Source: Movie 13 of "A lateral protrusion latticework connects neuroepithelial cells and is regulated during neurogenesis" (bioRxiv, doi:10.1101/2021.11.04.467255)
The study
The authors film the apical ends (endfeet) of neuroepithelial cells in the chick embryonic spinal cord, and examine the shape, dynamics and cytoskeleton of membrane protrusions that extend sideways from the endfeet below the adherens junctions.

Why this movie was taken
It is part of the description of the cytoskeleton of these lateral protrusions, in untreated tissue. Neural tubes were electroporated at stage HH10-12 and explants filmed live at HH17-18, viewed en face from the apical side. Labelling is mosaic, so dark areas may hold unlabelled cells. pm-eGFP marks the plasma membrane and F-tractin-mKate2 marks filamentous actin. Three panels, left to right: magenta (F-tractin, inferred from the fluorophore), green (membrane), and the two merged. Frames are maximum intensity projections of deconvolved stacks, 8 s apart; the printed clock (read as min:s) runs from 00:00 to 10:00. No scale bar is visible in the frames supplied.

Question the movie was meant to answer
Where is filamentous actin relative to the cell membrane and its protrusions, and how do the two signals compare over time?

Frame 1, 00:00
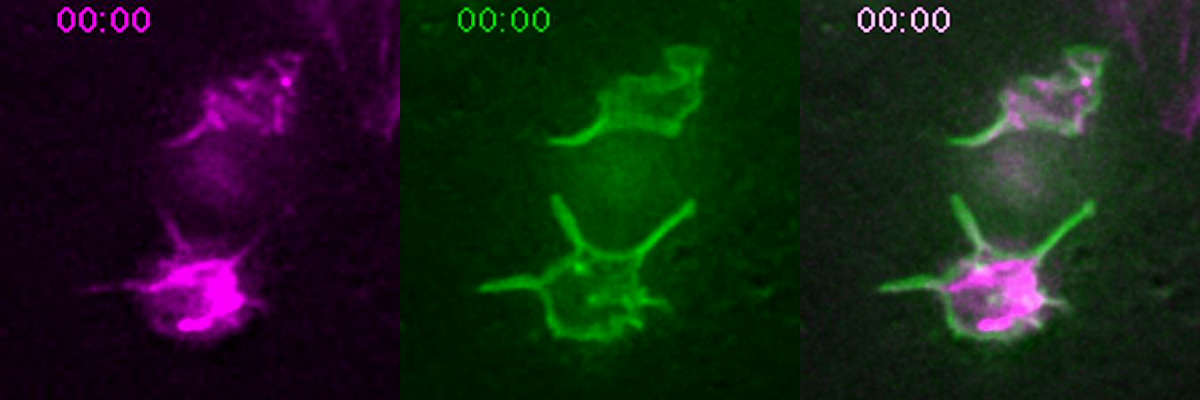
Neuroepithelial cells of the spinal cord span the wall of the neural tube, and each ends at the lumen in a small apical endfoot. Adherens junctions backed by an actin cable bind neighbouring endfeet into a sheet. Just below those junctions, the endfeet send protrusions sideways between or across their neighbours. In other cells, bundled actin stiffens thin filopodia, while branched actin pushes out sheet-like lamellipodia; this movie asks how F-actin is arranged here, by comparing F-tractin with the membrane marker.

Two labelled endfeet are already extended on either side of a rounded haze, present in both channels but without a sharp outline of its own. It is probably a weakly labelled neighbour, though fluorescence from a deeper cell could look the same. The lower endfoot has three long, slender processes and shorter ones on another side, so it reaches well beyond its own apical outline. The upper one has a single long, curved process and an irregular, folded border. F-actin is concentrated in the lower endfoot's body, in dense patches that may include junctional cable, but the projection merges depths. It continues into the processes more weakly: along the sideways one it can be followed nearly to the tip, whereas along one of the upward pair it thins out, with only a faint spot further out. The membrane therefore outlines these processes more completely than readily detectable F-actin does, although the bright body may make sparse filaments hard to see. One frame cannot show which processes are growing.

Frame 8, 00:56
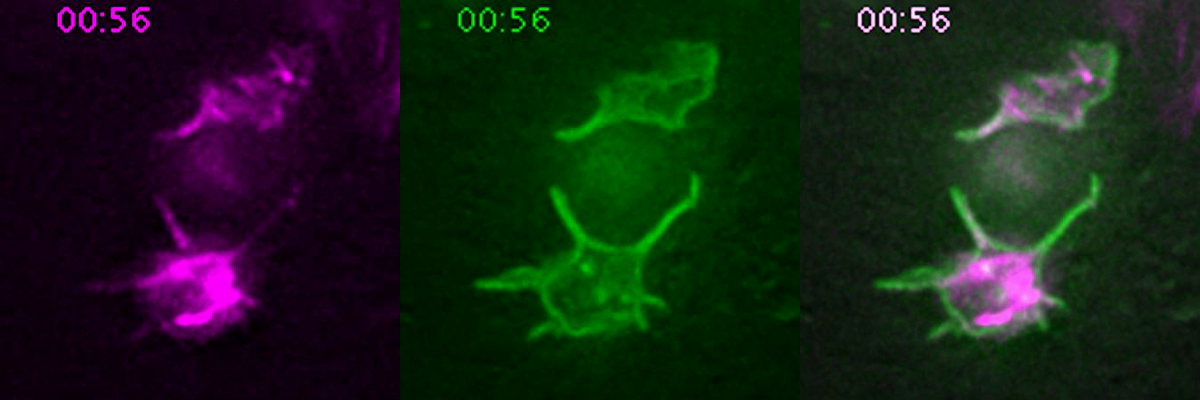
The lower endfoot is remodelling its protrusions within tens of seconds, each on its own schedule, which suggests that actin is controlled locally. A new short process emerges from its lower, previously smooth border in the first 16 s and is longer by 00:32, with only faint F-actin inside. The sideways process shortens and broadens near its base around 00:40, then extends again.

The upward pair differ. One first lengthens slightly and splays into a broader blade with two visible edges at 00:32–00:48, while F-actin forms a hazy band inside it. By 00:56 the blade has narrowed, its F-actin has sharpened into a distinct rod, and the tip has gained little overall. Filaments in a small lamella-like sheet are probably being drawn together into a bundle, although disassembly of the surrounding network would also leave a rod. The other process lengthens slightly and its tip bends, while its F-actin remains a thin, beaded trace that can now be followed almost to the end. That supports sparse filaments near the detection limit rather than an actin-free tip. F-actin brightness therefore does not simply track extension.

The upper endfoot's long process shortens slightly, while F-actin stays strongest toward its base.

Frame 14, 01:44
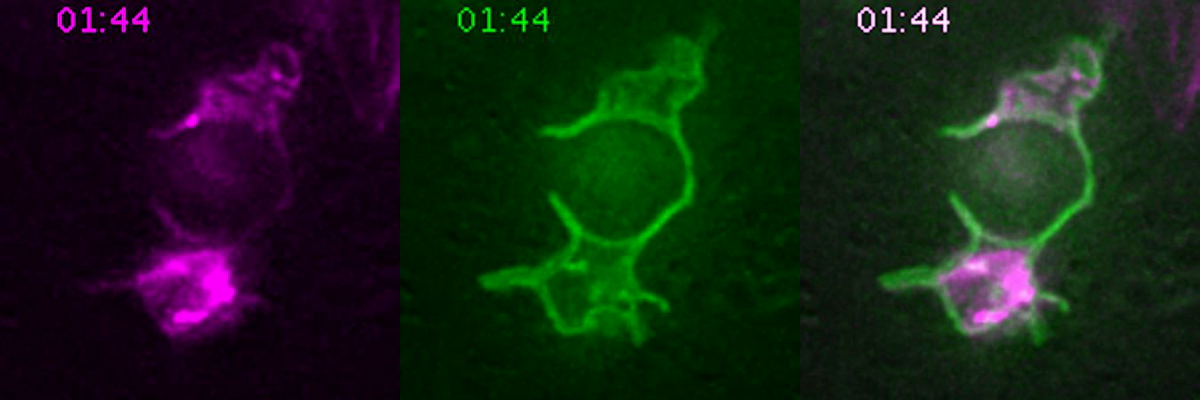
The two endfeet now make contact around the cell between them, and the upper endfoot does most of the reaching. From about 01:12 it sends a new process from its lower corner toward the lower endfoot's longer upward process, whose tip stays nearly still. The gap is small by 01:36 and closed at 01:44, so the new process crosses in about half a minute and the two form one continuous membrane arc; contact, overlap and fusion cannot be told apart here. Both processes follow the curve of the intervening cell, probably along its border.

Only a faint F-actin trace follows the new bridge, so fast extension does not require a bright bundle. Conversely, the other upward process loses its actin rod, yet its membrane hardly shortens: bundle turnover need not cause immediate retraction. F-actin also condenses into a spot near the base of the upper endfoot's older process. The lower endfoot meanwhile withdraws one short process and remodels others.

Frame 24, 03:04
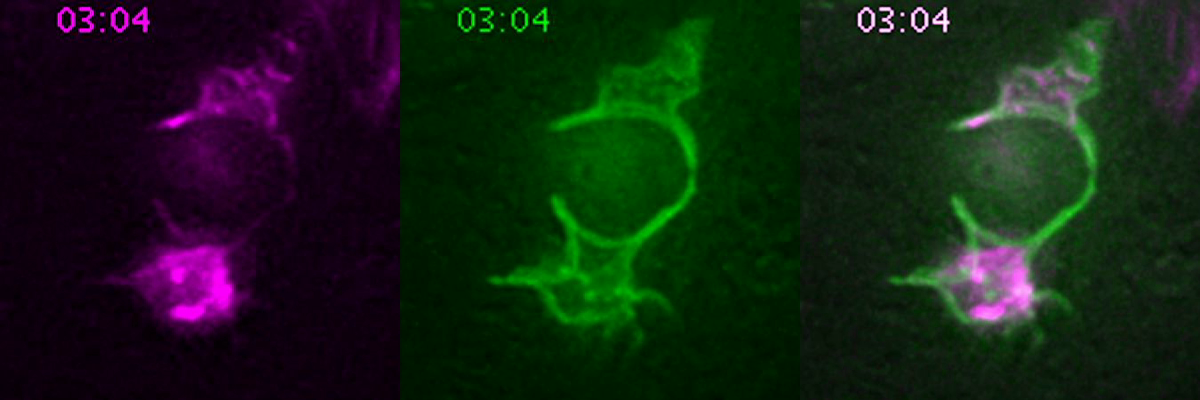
The contact between the endfeet appears to be a loose one. The membrane arc around the intervening cell is continuous at first, but a narrow break appears at the meeting point by 02:16, is widest at 02:32 and closes by 02:48; only a thin, dimmer point remains there at 03:04. Reopening favours two separate tips touching or overlapping over stable fusion, though a small shift in depth could also hide the join. F-actin along the arc stays faint, with no lasting accumulation at the meeting point.

In the upper endfoot's older process, the F-actin spot spreads toward the tip and becomes a bright rod by 02:24, while the membrane tip does not advance and even draws back slightly. Filaments are probably being assembled or bundled inside an existing shaft, again separating actin density from outgrowth.

The lower endfoot's sideways process narrows from a blunt paddle to a slender spike between 02:00 and 02:24, lengthening by about a third as it does so, then draws back by 02:40. Weak F-actin follows it. Its membrane can evidently switch between broader and thinner forms within about half a minute.

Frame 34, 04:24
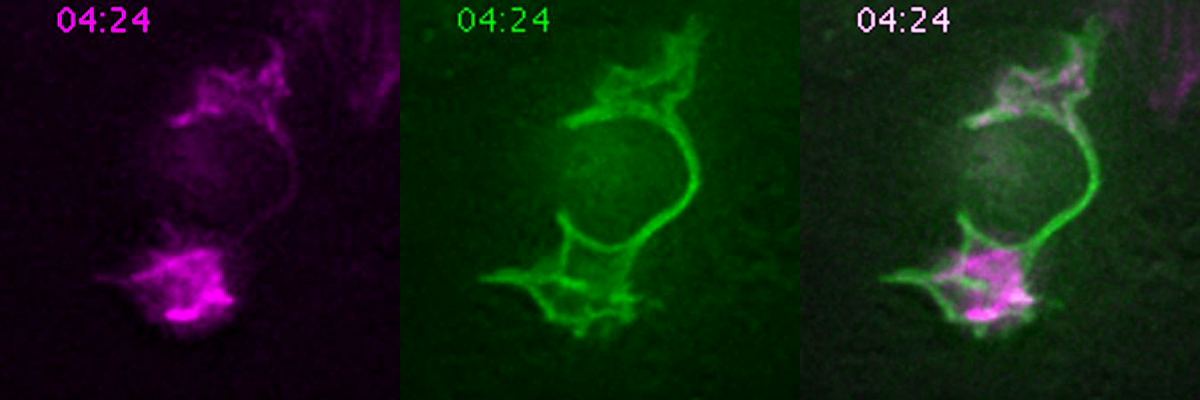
The two endfeet part and meet again at the same place, which strengthens the case for separate tips over stable fusion. A clear break opens in the membrane arc by 03:12, persists with varying width to about 04:00, and is closed at 04:08 and 04:24. Neither tip withdraws far, so small advances or bends are probably enough to restore contact. F-actin forms a faint patch near the lower tip while the gap is open, then a thin, nearly continuous trace along the closed arc. That trace could be filaments from both processes lying end to end or overlapping; it need not be one shared cable.

The upper endfoot's older process loses most of its actin rod after 03:44 and its membrane shortens slightly, so bundle loss and modest retraction coincide here, though neither is shown to cause the other.

The lower endfoot withdraws its hooked lower processes to stubs by about 04:00 and shortens its free upward process, while its sideways process persists and its base widens. Protrusions of one cell still follow separate schedules.

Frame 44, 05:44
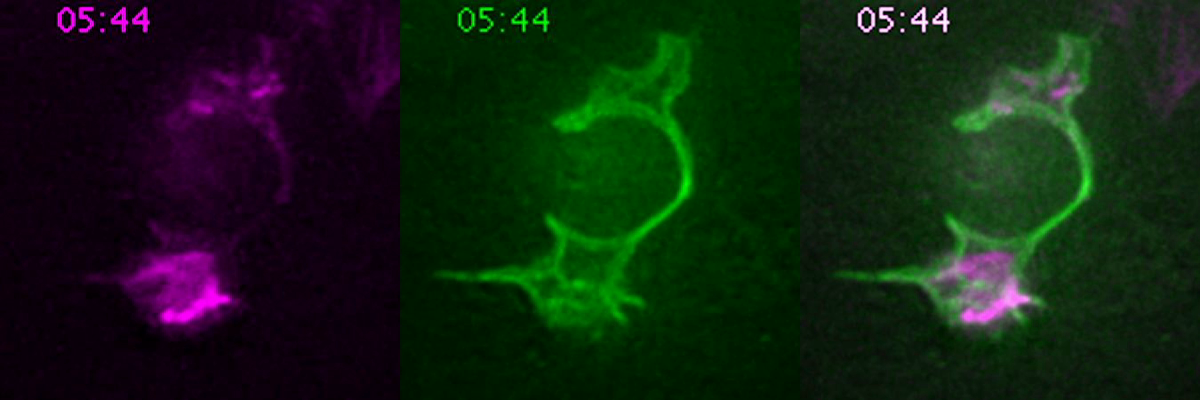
The two endfeet now keep their contact: the membrane arc stays closed in every frame. Its membrane signal is brightest near the bend, often about a third stronger than along the lower endfoot's stretch, as expected if the two processes overlap there. F-actin becomes clearer along the upper endfoot's stretch but falls off sharply near the same bend by 05:44. That step suggests each process has its own filaments, rather than sharing one cable.

The lower endfoot's sideways process nearly doubles in length, starting at about 04:48, with roughly half of the growth done by 05:04 and the rest by 05:44. Its shaft briefly widens on the way. F-actin, which reached close to the tip before this growth, is now detectable only along about the inner half, so the membrane tip has outrun the visible actin; sparse filaments probably lie below detection. On the opposite side, a short process extends by 05:04, hooks, then shortens by 05:44.

The upper endfoot's older process changes shape without advancing. F-actin clears from its tip, which broadens into a blunt lobe, and reappears as a short bright patch near the base from 05:20. Bundle loss may let the tip relax, although local branched actin could also widen it.

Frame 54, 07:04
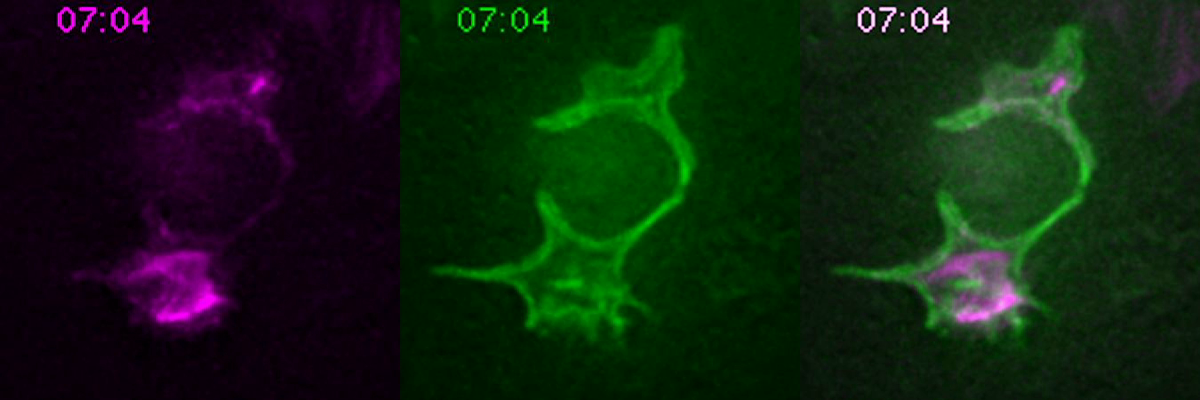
The lower endfoot extends and then broadens its free upward process. The process first lengthens as a slender spike by 06:40, with a short, distinct F-actin rod inside it, so here filament accumulation and extension coincide. Within 8 s it widens into a blunt, finger-like form with two visible edges, and the rod gives way to fainter strands and patches. New filaments, probably branched or loosely bundled, could be widening the shaft, although membrane sliding in from the endfoot might also contribute.

The same cell's sideways process retracts sharply, losing about a quarter of its length between 06:00 and 06:16, and regains it by 06:48. Its earlier steady growth has given way to cycles of retraction and regrowth.

The upper endfoot's older process reverses its blunting: the lobe narrows and its tip advances modestly by 07:04. F-actin first disperses into a haze, then reappears as a thin trace along the shaft while a separate compact spot brightens in the endfoot. Slimming thus coincides with renewed filament alignment, not a bright rod.

Contact persists, and the membrane stays brighter near the bend. F-actin along the upper stretch weakens, partly because F-tractin is fading across the field, and a faint trace continues beyond the bend.

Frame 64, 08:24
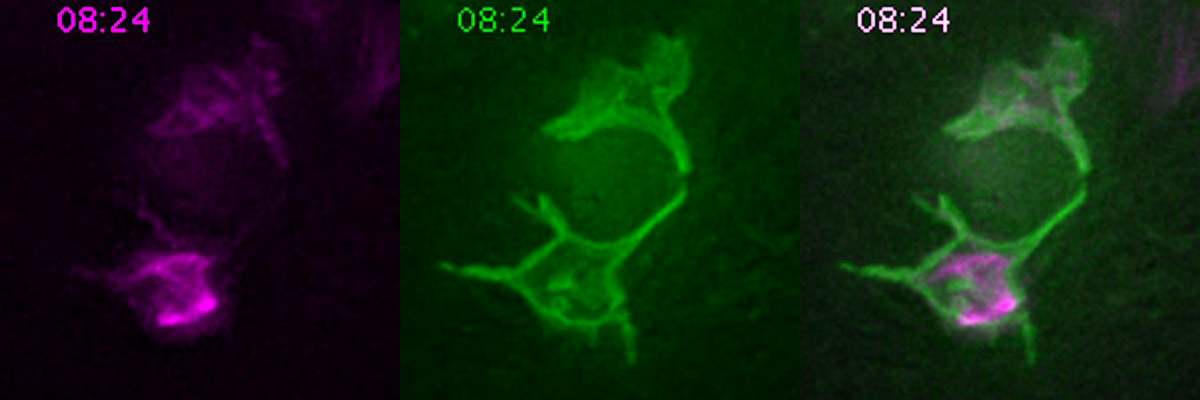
The endfeet lose their contact again: a clear gap opens by 07:44, a faint link partly bridges it around 08:08, and a narrow break remains at 08:24. The blunt upper tip and the tapered lower one are now distinct, strong evidence for two processes meeting reversibly. The break lies near the bend, and the upper process's F-actin streak ends close to it, which supports the earlier step in F-actin as a mark of the meeting point.

The lower endfoot's free upward process slims from a finger to a spike by 07:44, then forks after a fine side filament appears by 08:00. Faint F-actin enters the outer branch, perhaps newly nucleated or split from existing filaments. The sideways process retracts by more than a quarter by 07:20, recovers by 07:44, and does so again with a low near 08:08, a cycle of a little under a minute; its outer part looks beaded around 08:00. Below, scattered short processes give way to one longer process with little detectable F-actin.

In the upper endfoot, the compact F-actin spot disperses while a diffuse, streaked network becomes prominent and the older process turns lobed again. Its actin is probably being redistributed, although local disassembly and reassembly would look similar.

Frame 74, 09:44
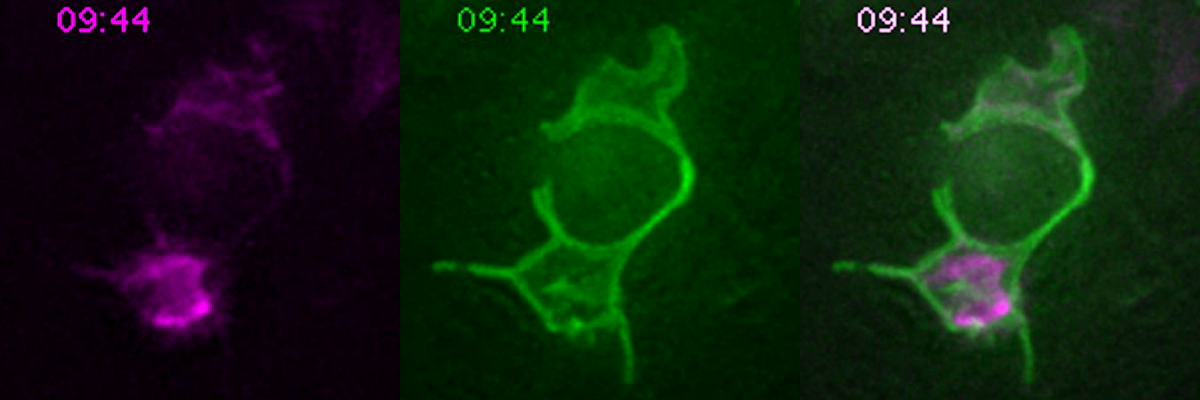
The endfeet restore their contact for a third time: the gap narrows to almost nothing by 08:40, closes by 08:48, and the arc stays continuous to 09:44. The membrane signal thickens and brightens at the bend, as expected if the two processes now overlap side by side there, although membrane accumulating in one tip could look the same. F-actin is only a thin trace through this stretch, so neither the renewed contact nor the brighter membrane comes with a dense actin bundle.

The lower endfoot withdraws the outer branch of its fork by 09:04, leaving one blunt process whose tip briefly splits again at 09:28. Branching is therefore transient, perhaps because filaments separate and rejoin near the tip. Its sideways process makes another retraction, losing about two fifths of its length between 08:40 and 09:04, and has regrown by 09:28. Its downward process lengthens and straightens, mostly after 09:20, with a faint F-actin trace just above background.

In the upper endfoot, the streaked F-actin network gathers into a clearer band along the border facing the intervening cell, while the older process changes from a lobe to a hook.

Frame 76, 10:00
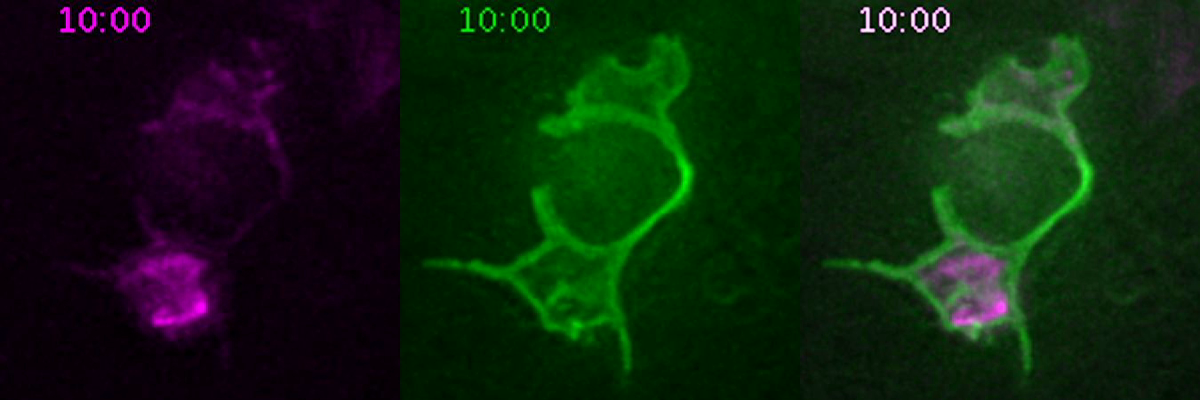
The lower endfoot thickens its free upward process while F-actin extends along the shaft. At 09:44 the signal is mostly a short stub at the base. By 10:00 a faint trace runs well up the process, and the slightly notched tip has become one blunt end with little advance. As in its earlier broadening, filaments are probably being added inside an existing protrusion. The sideways process lengthens modestly and its interrupted outer membrane becomes continuous, yet F-actin still fades toward its tip.

The contact between endfeet holds to the end, and its membrane is again brightest at the bend. F-actin becomes clearer along the upper stretch and stays thin beyond the bend. The faint trace in the downward process becomes clearer too, which favours sparse filaments there over none.

Over these ten minutes, F-actin is densest in the lower endfoot's body and variable within protrusions, whose membrane can extend, broaden or persist without a lasting bright bundle.

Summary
Neuroepithelial endfeet meet at the lumen, where adherens junctions bind neighbours; just below, they extend lateral protrusions. Here two labelled endfeet, separated by a rounded, hazy intervening cell, remodel these protrusions within tens of seconds, each on its own schedule. The upper endfoot sends out a new process from about 01:12, which reaches the lower endfoot's longer process by 01:44. Their contact breaks and re-forms: briefly from 02:16 to 02:40, clearly from 03:12 to about 04:00, and again from 07:44 until closure at about 08:48, then holds to 10:00. Separate tips meeting or overlapping explain this better than stable fusion, and the membrane is brightest where they would overlap.

Other protrusions switch form. The lower endfoot's sideways process nearly doubles in length between 04:48 and 05:44, then retracts by a quarter to two fifths and regrows four times, with lows near 06:16, 07:20, 08:08 and 09:00. Its free upward process splays and narrows in the first minute, later extends and broadens, forks around 08:00 and becomes blunt again. F-actin inside them rises and falls, probably through local assembly, bundling and disassembly. The movie shows no net actin flow and tests no regulator.

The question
Partly answered. F-actin is densest in the lower endfoot's body and enters the protrusions, where it is weaker, variable and often strongest near the base (00:00, 05:44, 10:00). In the sideways process it reaches along about nine tenths of the length before 04:48, but only about half at 05:44, when the membrane has just extended. The two signals are not tightly coupled: a rod appears without net tip advance by 00:56 and again by 02:24, and the bridging process extends by 01:44 with only a faint trace, yet at 06:40 a rod and extension coincide. Faint traces suggest sparse filaments rather than actin-free membrane. F-tractin fades by about 40% over the movie, in both endfeet and in unrelated signal, while membrane signal holds, so bleaching probably hides weak filaments late on; rapid local losses are not explained by it. Projection and the bright body also limit the comparison; junctional actin, depth and filament architecture remain unresolved.

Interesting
1. Two endfeet contact each other repeatedly around an intervening cell. A companion movie (Movie 11), with the two cells labelled differently, shows separate tips meeting, which supports reversible contact here. This could let non-adjacent cells signal: in mouse spinal cord, protrusions of neural progenitors reach distant cells and carry the Notch ligand DLL1 (PMC11789279). Repeated contact is likely, function unknown here. Image contacts at higher axial resolution with a DLL1 or calcium reporter.

2. Actin rods form and vanish without matching tip movement, lobes, fingers and forks interconvert, and one process cycles in length roughly once a minute. One protrusion may switch between bundled and branched actin; microtubules could also support shafts, since EB3 comets enter a protrusion in Movie 14. The mismatch is fairly secure, the mechanism a guess. Film fascin and Arp2/3 reporters with F-actin, then inhibit Arp2/3 or formins acutely, using a second actin probe, because F-tractin can itself bundle actin at high levels (PMC11809415).

3. The intervening cell keeps a rounded profile, and the bridging processes follow it. It might be a cell rounded for mitosis at the lumen, with neighbours reaching around it. Confidence is low, because no division is seen, its haze has no sharp outline of its own, and an ordinary endfoot could look similar. Add a chromatin reporter and a junction marker, and compare protrusions beside dividing and non-dividing cells.

